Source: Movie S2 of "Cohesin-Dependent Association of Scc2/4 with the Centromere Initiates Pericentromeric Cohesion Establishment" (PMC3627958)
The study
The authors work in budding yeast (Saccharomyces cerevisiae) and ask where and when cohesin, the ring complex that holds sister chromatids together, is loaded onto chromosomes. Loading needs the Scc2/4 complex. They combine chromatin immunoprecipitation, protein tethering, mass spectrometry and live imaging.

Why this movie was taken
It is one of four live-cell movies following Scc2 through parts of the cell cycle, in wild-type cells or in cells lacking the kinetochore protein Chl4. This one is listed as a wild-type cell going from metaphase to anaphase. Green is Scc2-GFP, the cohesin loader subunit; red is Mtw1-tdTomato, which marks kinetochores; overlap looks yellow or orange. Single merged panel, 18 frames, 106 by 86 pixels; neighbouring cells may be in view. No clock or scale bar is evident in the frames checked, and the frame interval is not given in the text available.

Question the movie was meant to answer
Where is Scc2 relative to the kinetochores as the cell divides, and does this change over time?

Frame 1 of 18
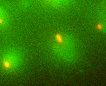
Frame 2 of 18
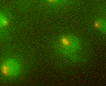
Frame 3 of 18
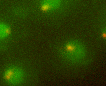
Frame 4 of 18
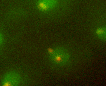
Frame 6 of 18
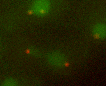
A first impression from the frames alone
Scc2 leaves kinetochores at the fast spindle jump, not at first sister separation. Seen: the central cell's sister clusters are already well apart in frame 4 yet still carry Scc2 overlap. After the large jump into frame 5, both clusters are compact, bright and nearly free of Scc2. The top cell repeats the order: one Scc2-positive cluster remains at intermediate spacing in frame 6, and none in frame 7. The top cell's foci persist while the central cell's are gone, so field-wide bleaching is a poor explanation. Established: separation of sister centromeres requires cohesin cleavage. Inference: the loader's kinetochore receptor may survive initial cleavage and be switched off slightly later, by falling Cdk or other mitotic kinase activity, phosphatase activation, loss of tension, or physical exit from the main nucleoplasm.

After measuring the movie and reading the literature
Cohesin loader fades from kinetochores as anaphase starts
In two of two dividing yeast cells the cohesin loader is still on both sister kinetochore clusters when they are modestly apart and is much weaker one frame (7 minutes) later when they are far apart, which the paper's own figure already shows, for one of these cells, as the change from metaphase to anaphase.

What could not be tested comes first. No cohesin cleavage marker, no fast z-stack and no chl4Δ movie were available, so the mechanism proposed by the first reader is untested. The claims below cover two wild-type cells and four kinetochore clusters in one movie.

Budding yeast concentrates the cohesin loader Scc2 at its kinetochores. In 2 of 2 dividing cells it is still there after the two clusters have visibly parted, and weaker after the large jump. The central cell goes from about 4 px apart to 11.4 px in frame 4 and 39.7 px in frame 5; the top cell from 5 px to 12.2 px in frame 6 and 35.9 px in frame 7. At 11-12 px Scc2 exceeds off-kinetochore fits on 4 of 4 clusters. One frame later it has fallen on 4 of 4, but only two clusters are at or close to the null; the other two keep about half. The green/red ratio drops from 0.22-0.40 to 0.06-0.16, without overlap in 18 fit settings.

Some measurements cut the other way. Fourteen of 20 later cluster-frames still show small green excess, either residual Scc2 or bleed-through. Undivided neighbours with dim or edge foci give fit-dependent values, notably the right cell in frame 7. Bleaching remains a poor cause in the two dividing cells, since top foci stay at 33-36 in frame 6 when the central ones are 8-9.

The interpretation fails on its premise. Separated sister centromeres do not imply cleaved cohesin in budding yeast, where bioriented centromeres are pulled apart during metaphase (established knowledge). The authors label frame 4 metaphase; another study scores anaphase onset at 3 µm CEN separation, while frame 4 is probably 1.4-1.9 µm, a rough estimate. This is wide for metaphase, so very early anaphase is possible. With 7-min frames the order of cleavage and release cannot be read.

The simplest account, inferred for these cells, is the paper's: Scc2 needs Scc1 at centromeres, and Scc1 is cleaved in anaphase. A second switch through the Ctf19 receptor or DDK is plausible but not tested here.

The event is already published. Figure 2F shows frames 3-6 of this very cell, with two arrowheads on separated Scc2 spots at 7 min and none at 14 min. What I add is the second cell, the numbers and the partial residue. I score it low.

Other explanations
1) Scc2 outlasts initial cohesin cleavage, then a second step (Cdk, DDK, phosphatase) releases it: about 10%. For: wide spacing at frames 4 and 6; half-signal in 2 of 4 clusters just after the jump. Against: no cleavage or kinase marker; 7-min frames; gradual loss also fits gradual cohesin removal.
2) Kinetochores leave the main nucleoplasm and only background falls: about 5%. For: local background drops too (68 to 38, 99 to 44). Against: excess over background falls in 4 of 4 clusters.
3) Bleaching or focus: under 3%. For: the undivided right cell also gives an uncertain focus in frame 7. Against: top foci are 33-36 in frame 6 while the central cell's are 8-9; Mtw1 stays sharp.
4) Nuclear haze explains frames 4 and 6: under 3%. Against: nulls in both nuclei.
5) Red bleed-through explains the early overlap: under 3%. Against: green/red falls with red held or rising. It remains possible for the late residue.

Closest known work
Nearest: PMC3627958 (source, opened). Same event, cell and frames, in Figure 2F. What is left as new is small: the second (top) cell, the numbers, and the half-signal in 2 of 4 clusters just after the jump.
PMC5610175 (opened, passages): Scc2-GFP with Mtw1-tdTomato; DDK-phosphorylated Ctf19 is the receptor and Scc1 is also required. No anaphase release timing in the passages read.
PMC4471937 (opened, passages): Scc2-GFP foci in diploids, scored for presence, not timing of loss.
PMC3679449 (opened, passages): DDK recruits Scc2 in G1; nuclear Dbf4 drops from anaphase onset. A candidate second switch, not tested for Scc2 release.
PMC5678280 (opened, passages): Scc1 cleavage alone is insufficient for prompt cohesin removal in early anaphase. Cohesin, not Scc2.

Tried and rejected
Bleaching, defocus, nuclear haze and fit-setting dependence: tested, rejected as main causes in the two dividing cells. Bleed-through: rejected for the early overlap, unresolved for the late residue. Undivided cells as a positive control: detected in every fit for the central (frames 1-3) and top (frames 3-5) cells, bottom-left frames 1-2 and right frames 4-6; fit-dependent for right frame 7, bottom-left frame 3 and the left-edge cell. My first single-blob fits missed bottom-left frames 2-3, showing that method is weak on unresolved pairs. chl4Δ movie: not available. Pixel size: not fixed. None of the searches or passages read turned up Scc2 release timed against cohesin cleavage; only open papers were searchable.

